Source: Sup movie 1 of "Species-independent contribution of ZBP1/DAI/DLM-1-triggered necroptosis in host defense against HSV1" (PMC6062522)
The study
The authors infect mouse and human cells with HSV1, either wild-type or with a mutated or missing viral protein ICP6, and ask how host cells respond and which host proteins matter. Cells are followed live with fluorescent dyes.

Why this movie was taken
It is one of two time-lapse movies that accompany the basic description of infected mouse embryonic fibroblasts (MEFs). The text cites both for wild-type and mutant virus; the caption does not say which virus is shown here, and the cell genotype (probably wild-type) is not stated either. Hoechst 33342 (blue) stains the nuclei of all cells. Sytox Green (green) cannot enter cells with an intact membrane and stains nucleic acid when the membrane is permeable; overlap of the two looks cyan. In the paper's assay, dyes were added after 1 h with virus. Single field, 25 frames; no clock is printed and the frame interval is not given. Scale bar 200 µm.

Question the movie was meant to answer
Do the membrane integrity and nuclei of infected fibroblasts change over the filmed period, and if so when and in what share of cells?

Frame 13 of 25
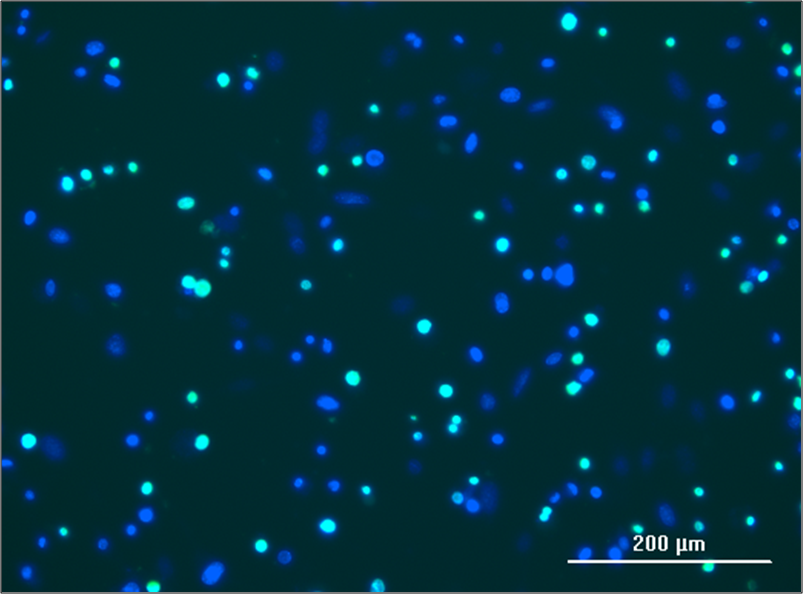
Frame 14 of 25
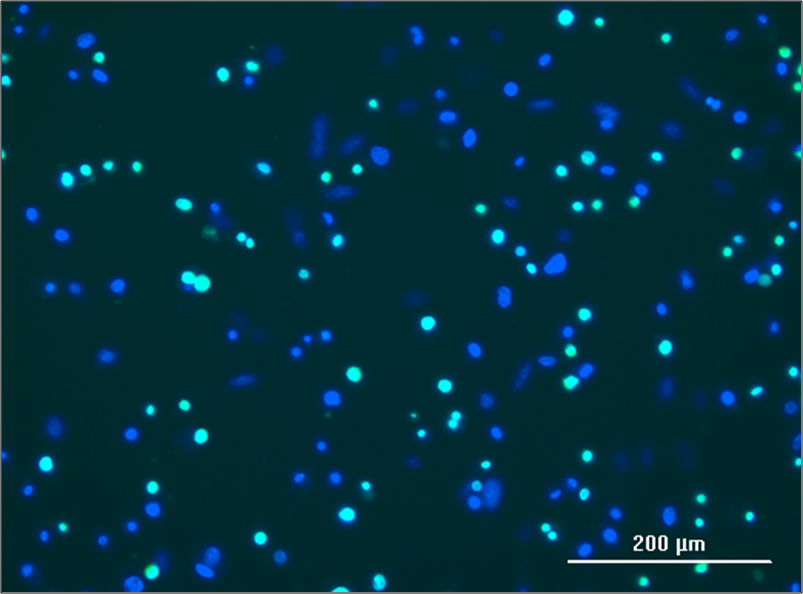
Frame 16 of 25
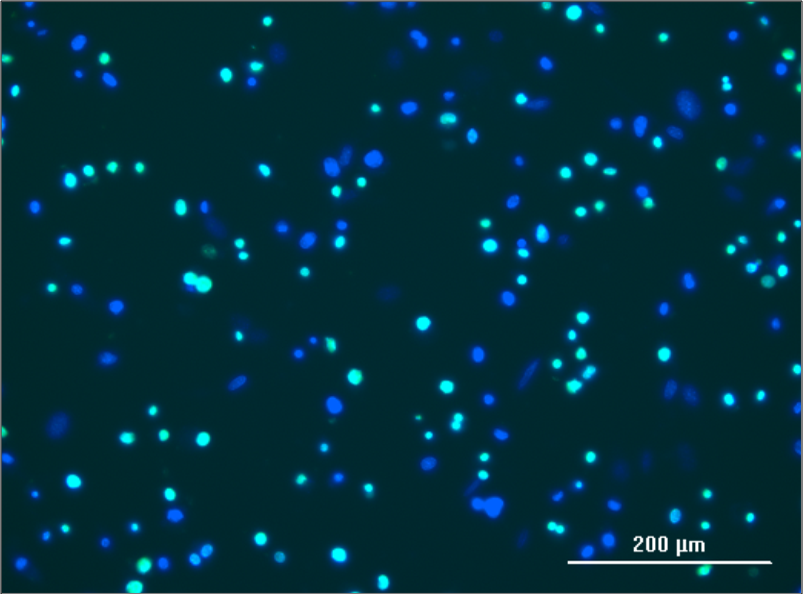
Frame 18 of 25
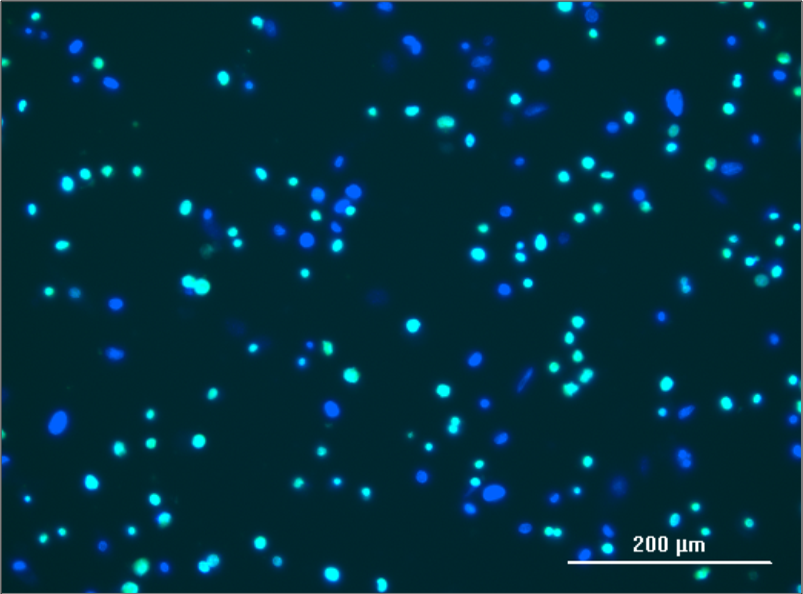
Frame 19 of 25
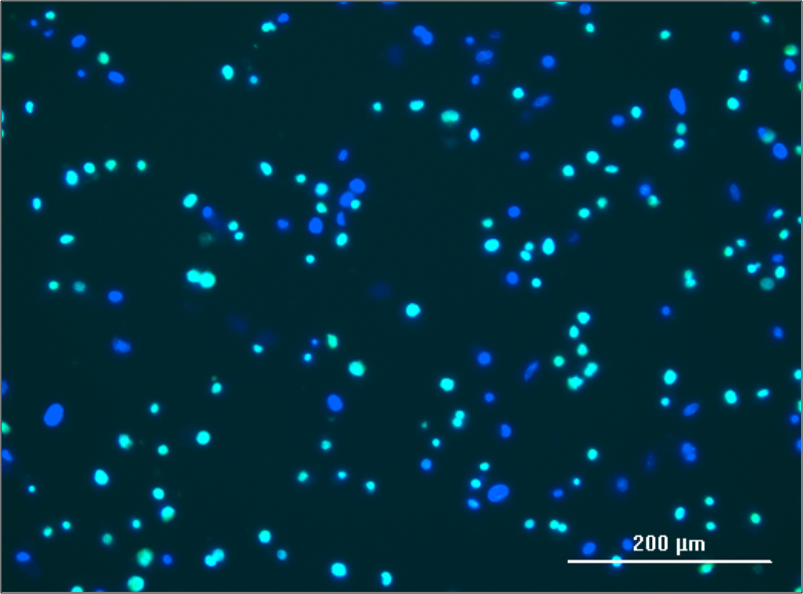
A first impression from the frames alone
A large pre-lytic nucleus jumps several nuclear diameters about one frame before its membrane fails. Seen: cells had nearly stopped moving by this stage (about 3-4 µm per frame), yet each of these nuclei shifts roughly 35-50 µm in one frame step and then admits Sytox in the next. The right one jumps between frames 14 and 15 and is lysing at frame 16. The far-left one holds position over frames 16-19, jumps between 19 and 20 while changing from an oval to a rounder shape, and is Sytox-positive at 21. Their size makes the matching fairly secure. Inference: the cell suddenly loses adhesion and recoils or rounds up while its membrane still excludes dye, so detachment would be a discrete step before rupture. The lower-centre large nucleus lyses without such a jump, so the step is not universal. The notes describe only gradual slowing.

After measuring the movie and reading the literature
Two big nuclei shift just before cell lysis
Two unusually large nuclei in infected fibroblasts really do shift about 36 and 53 micrometres in one frame just before their cells let in a death dye, but once these two are set aside the other dying cells jump no more often at that moment than matched cells that are not about to die.

The test the idea needs came out against it. I compared compacted nuclei about to lyse with equally bright nuclei at the same frames that were not. One frame before Sytox entry, 3 of 46 moved more than 20 px, against 0.95 expected (p=0.066). Without the two nuclei that prompted the question, it was 1 of 44 against 0.89, and that one is a tracking swap. So there is no general displacement step before rupture that I can detect, although a rate of a few per cent would be missed.

The two jumps themselves are real. After drift correction the right-hand nucleus moves 53 px (about 53 µm) between frames 14 and 15, still excludes Sytox there, and is permeable at 16. The far-left nucleus moves 36 px between 19 and 20, turns from oval to round, and is permeable at 21. No comparable Sytox-negative nucleus lies within 75 px, so identities hold. They are 2 of 17 large late-lysing nuclei; most of the rest lyse nearly in place.

The first reader missed two things. The left nucleus brightened sharply two frames before it moved, so compaction came first. When the right nucleus jumped, two already permeable neighbours moved 10-13 px while most others moved 2-5 px, and the nucleus then partly returned. Dead cells cannot crawl, so that jump is at least partly mechanical. A bright nucleus that moved 30 and later 21 px never took up Sytox.

Some measurements favoured the idea: with less strict controls, large steps were commoner in the last two or three steps before lysis. The excess was not specific to minus one frame, and for bright nuclei it vanished against earlier times in the same lysing tracks (p=0.6). The second movie gave one ambiguous candidate among 24 events.

For these two cells, retraction of a large spread cell during compaction, sometimes with pull from neighbours, is the simplest reading. It is inferred: adhesion, membrane shape and pathway were not imaged. The frame interval is probably about an hour (inferred from Fig. 1a), over which 50 µm is plausible for a motile fibroblast and was common early in this movie.

All figures and supplements of the source paper were opened; none tracks nuclei. The nearest paper opened, PMC10165398, shows live cells rounding after partial de-adhesion. What is left as new is an anecdote of two nuclei.

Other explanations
1. Discrete loss of adhesion before rupture (reader's view; about 8%). For: 2 secure cases with dye excluded. Against: the matched test above; 15 of 17 large late nuclei have no real jump at minus one; 3 of 35 bright survivors make 4 such jumps without ever taking up Sytox, of which S7 (30 px at 14-15, 21 px at 19-20) is clear by eye (S30 is at the image edge and S33 at the scale bar, so less secure).
2. Passive pull or recoil in a clump (about 17%; main rival for the right nucleus). For: two already Sytox-positive neighbours 23 and 36 px away shift 13 and 10 px in the same step while most others shift 2-5 px; dead cells cannot crawl; the nucleus partly returns. Against: the left nucleus has no co-moving neighbours.
3. Ordinary migration sampled coarsely (about 15%). For: the interval is probably about 1 h (25 frames against hourly points to 24 h in Fig. 1a; inference), and such steps were common early. Against: the left nucleus stepped under 10 px and the right under 15 px in the frames just before.
4. Mismatch or stage drift: excluded for these two, but mismatches explain other tracker jumps, e.g. E12 and E103.

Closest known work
Nearest opened: PMC10165398 (passages opened). Partial loss of substrate adhesion makes HeLa cells round up by ROCK-dependent actomyosin. Same: live cells round on de-adhesion. Differs: enzymatic detachment, no virus, no lysis. Left as new: only that 2 nuclei shift by tens of micrometres one frame before dye entry in HSV1-infected MEFs; the mechanism is not shown to be the same.
PMC5752838 (review, passages opened): apoptotic rounding follows detachment from matrix; necroptosis shows swelling and membrane rupture; pyroptotic cells stay attached. Differs: no nuclear displacement timed to dye entry.
PMC11285858 (not opened; abstract opening): rounding, motility loss and lysis kinetics in giant-virus infected amoebae. Differs: organism and virus.
PMC5686157 (not opened): cell rounding as the hallmark cytomegalovirus effect. Differs: virus, no lysis timing.
PMC9709077 (not opened): light-activated MLKL; not checked for displacement.

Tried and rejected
AGAINST a peak at minus one: state- and frame-matched test, lags -4 to 0: 1/35, 2/35, 1/37, 3/46, 1/42 against 1.16, 1.02, 0.94, 0.95, 0.71 expected; without the two nuclei the minus-one count is 1/44 against 0.89. Late events >25 px at lags -5 to 0: 3, 3, 3, 4, 3, 4 in order -5, -4, -3, -2, -1, 0 give 3, 3, 3, 4, 3, 4 of 71-87. Bright nuclei, lags -1 and 0, 9/117 against 7/129 earlier in the same tracks, p=0.6.
FOR, but not relied on: frame-matched only, >20 px at lags -2, -1, 0: 7, 9, 6 against 2.7, 1.6, 2.6, with controls not matched for brightness; 9/117 against 5/267 in survivors, p=0.014; large bright nuclei 5/31, 5/34, 5/32 at lags -2, -1, 0 against 1/40 earlier and 0/111 in survivors, which includes onsets at 11-12 and link errors and depends on a size cut that S7's jump (area 326 against 330) just misses.
Alignment to Hoechst brightening: 10/73 steps >20 px at the brightening step, 3-6 of 52-72 at neighbouring lags; not followed up.
Could not be run: adhesion or phase imaging, shorter interval, MLKL or ROCK inhibition. Hoechst is saturated, so compaction is only qualitative.

